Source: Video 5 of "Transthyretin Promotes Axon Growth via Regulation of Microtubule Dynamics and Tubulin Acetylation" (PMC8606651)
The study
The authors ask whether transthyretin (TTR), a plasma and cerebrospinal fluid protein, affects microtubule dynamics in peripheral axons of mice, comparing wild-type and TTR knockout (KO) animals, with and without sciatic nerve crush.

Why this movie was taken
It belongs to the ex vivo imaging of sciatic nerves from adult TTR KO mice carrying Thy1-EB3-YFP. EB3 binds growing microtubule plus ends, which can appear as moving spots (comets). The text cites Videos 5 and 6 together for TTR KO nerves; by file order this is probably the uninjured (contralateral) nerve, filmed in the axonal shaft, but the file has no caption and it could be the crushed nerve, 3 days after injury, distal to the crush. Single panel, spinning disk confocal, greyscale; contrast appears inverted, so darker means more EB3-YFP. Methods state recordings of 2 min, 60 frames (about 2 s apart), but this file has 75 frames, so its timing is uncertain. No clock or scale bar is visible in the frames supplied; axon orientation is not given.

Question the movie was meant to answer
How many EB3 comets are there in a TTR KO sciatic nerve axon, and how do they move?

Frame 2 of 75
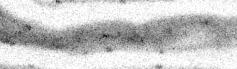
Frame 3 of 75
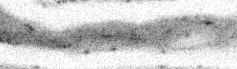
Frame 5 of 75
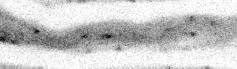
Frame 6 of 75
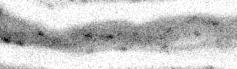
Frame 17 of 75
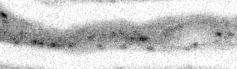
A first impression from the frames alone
Recurrent slow-then-fast site: growing ends creep at the upstream end of the core strip, then leave about three times faster. Seen: the core spot creeps from frame 2 to about frame 7 (roughly 0.04 shaft widths per frame). It is densest at frames 9 to 11 and then runs on at roughly 0.1 width per frame to frame 22. Near the same place, allowing for axon drift, a dense spot stays almost put in frames 46 to 53. Another creeps in frames 60 to 66 and then a spot runs forward at normal speed to frame 72. The comet trailing in frames 5 to 15 is lost there, and a dense spot is present there again at frame 24, moving on afterwards. Inference: this could be a pause and rescue site, a place where new ends are nucleated, or a bundle whose ends queue and then release, so the strip could shape growth rather than be a passive aggregate. The main alternative is optical: a fixed spot merging with passing ends would bias the apparent position and mimic a pause. The estimates are by eye, from frames that are not all consecutive.

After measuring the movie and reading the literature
One growing microtubule tip slows, then speeds up
In one uninjured mouse nerve fibre, one bright growing microtubule tip clearly moved at about half speed across a faint fixed streak before speeding up; two fainter tips looked similar but tracking errors could explain them, others passed at normal speed, and none was seen to stop.

The proposed site where growing microtubule ends pause and then leave three times faster is not established. Of three passages named by the first reader, one is secure. The tests against a special site came first: scanning the whole axon gives p 0.16, and no other movie opened shows such a place (0 of 3, low power).

What is seen: a faint fixed EB3-YFP strip, 10-20% above its lane. After correcting drift and subtracting fixed signal, all three passages fit as about 1.6-1.9 px/frame over the strip and 3.3-3.4 beyond it, a twofold change. None of the followed ends stopped: the spot said to stay put in frames 46-53 advances about 11 px. The comet of frames 5-15 is not captured; it crosses at normal speed 2-3 px higher. The spot at frame 24 is another comet, arriving from upstream and slowing mildly.

How far can these speeds be trusted? I added artificial comets of constant speed to the real movie and followed them without guidance. Bright ones never mimicked the effect (0 of 52). Faint ones did in 4 of 16 and 4 of 25 recovered tracks. The first passage is bright; the second and third are as faint as the comets that fail. My first, guided test was too lenient.

Is the place special? Box speed hardly differs from the rest (2.65 against 2.71), and 7 of 11 accelerating tracks lie elsewhere. Some results point the other way. In the named box 3 of 4 eligible tracks accelerate (p 0.066). In a narrower lane, chosen after looking, 3 of 3 do (p 0.023), and no same-size window matched it. That is a hint from a few tracks in one axon.

The best account is ordinary uneven growth in one or two comets, with tracking confusion in two faint ones. A bundle tilted in depth is the main rival, since a single plane lowers projected speed and darkens the strip. Cause and mechanism are untested; upstream feeders argue against nucleation for all but the first spot.

Figure 2E shows what looks like this axon, uninjured, with fixed bands and largely straight tracks. The paper reports one mean speed per track. The nearest paper opened shows pauses and variable growth in vitro. Nothing secure is left as new; a z-stack and more axons would decide whether the lane is real.

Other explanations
1. Oblique bundle, tilted in depth, about 0.18. It would lower projected speed and darken the strip. For: narrow lane; spot 1 brightens as it speeds up (35-68 before, 104-119 at frames 8-10). Against: events 2 and 3 do not brighten in the same way. Needs a z-stack; not testable here.

2. Real local slowing by crowding, an organelle or a stable bundle, about 0.12. For: event 1, comet C and the narrow-lane clustering. Against: scan p 0.16, neighbours unaffected, fixed bands elsewhere not consistently slow.

3. Nucleation or rescue site, about 0.03. Only spot 1 lacks a visible feeder, and the movie starts there. Comet C comes from upstream, and event 2 probably does. No marker of new ends.

4. Optical merging or linking error as the whole explanation, about 0.02: it can account for events 2 and 3 but not event 1.

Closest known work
Nearest opened: PMC10752587: single microtubules in vitro pause and differ persistently in growth speed, and pausing in cells is cited there. Same: uneven growth. Differs: purified tubulin under load, no axon, no fixed place. Left as new: nothing secure; only the possibility of a fixed slow lane in a mature axon.
PMC8606651 (source, opened): what looks like the same axon plotted, mean growth rate only.
PMC5397401 (passages): EB3 in zebrafish sensory axons; speed differs between axon types; no recurrent slow site in the passages read.
PMC4947180 (passages): augmin and gamma-tubulin set comet density; gamma-tubulin depletion leaves mean speed unchanged; no such site in the passages read.
PMC12876149 (passages): EB3 in adult rat DRG and retinal neurons; slower comets in the retinal soma; no shaft site in the passages read.
PMC5383399 (abstract only): KIF21B induces pausing.

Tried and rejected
Drift as cause: 4.8 px over 75 frames, too small, and corrected. Bleaching: lane signal falls from 138 to 102, normalised. Repeated or spliced frames: none; brightness steps every 5 frames look like compression. Saturation: few pixels, mostly frames 8-11. Slowing across the whole axon width: bottom lane 3.0 px/frame at the same x; the top lane does dip to 1.75 near x 116, which could be the same effect spreading or a chance dip.
My own earlier claim that the fixed strip hardly biases tracking: withdrawn for faint comets after the unguided 2-D test.
Not possible here: a z-stack for tilt, bleaching of the strip, labels for new ends, absolute speed (scale and frame interval uncertain).

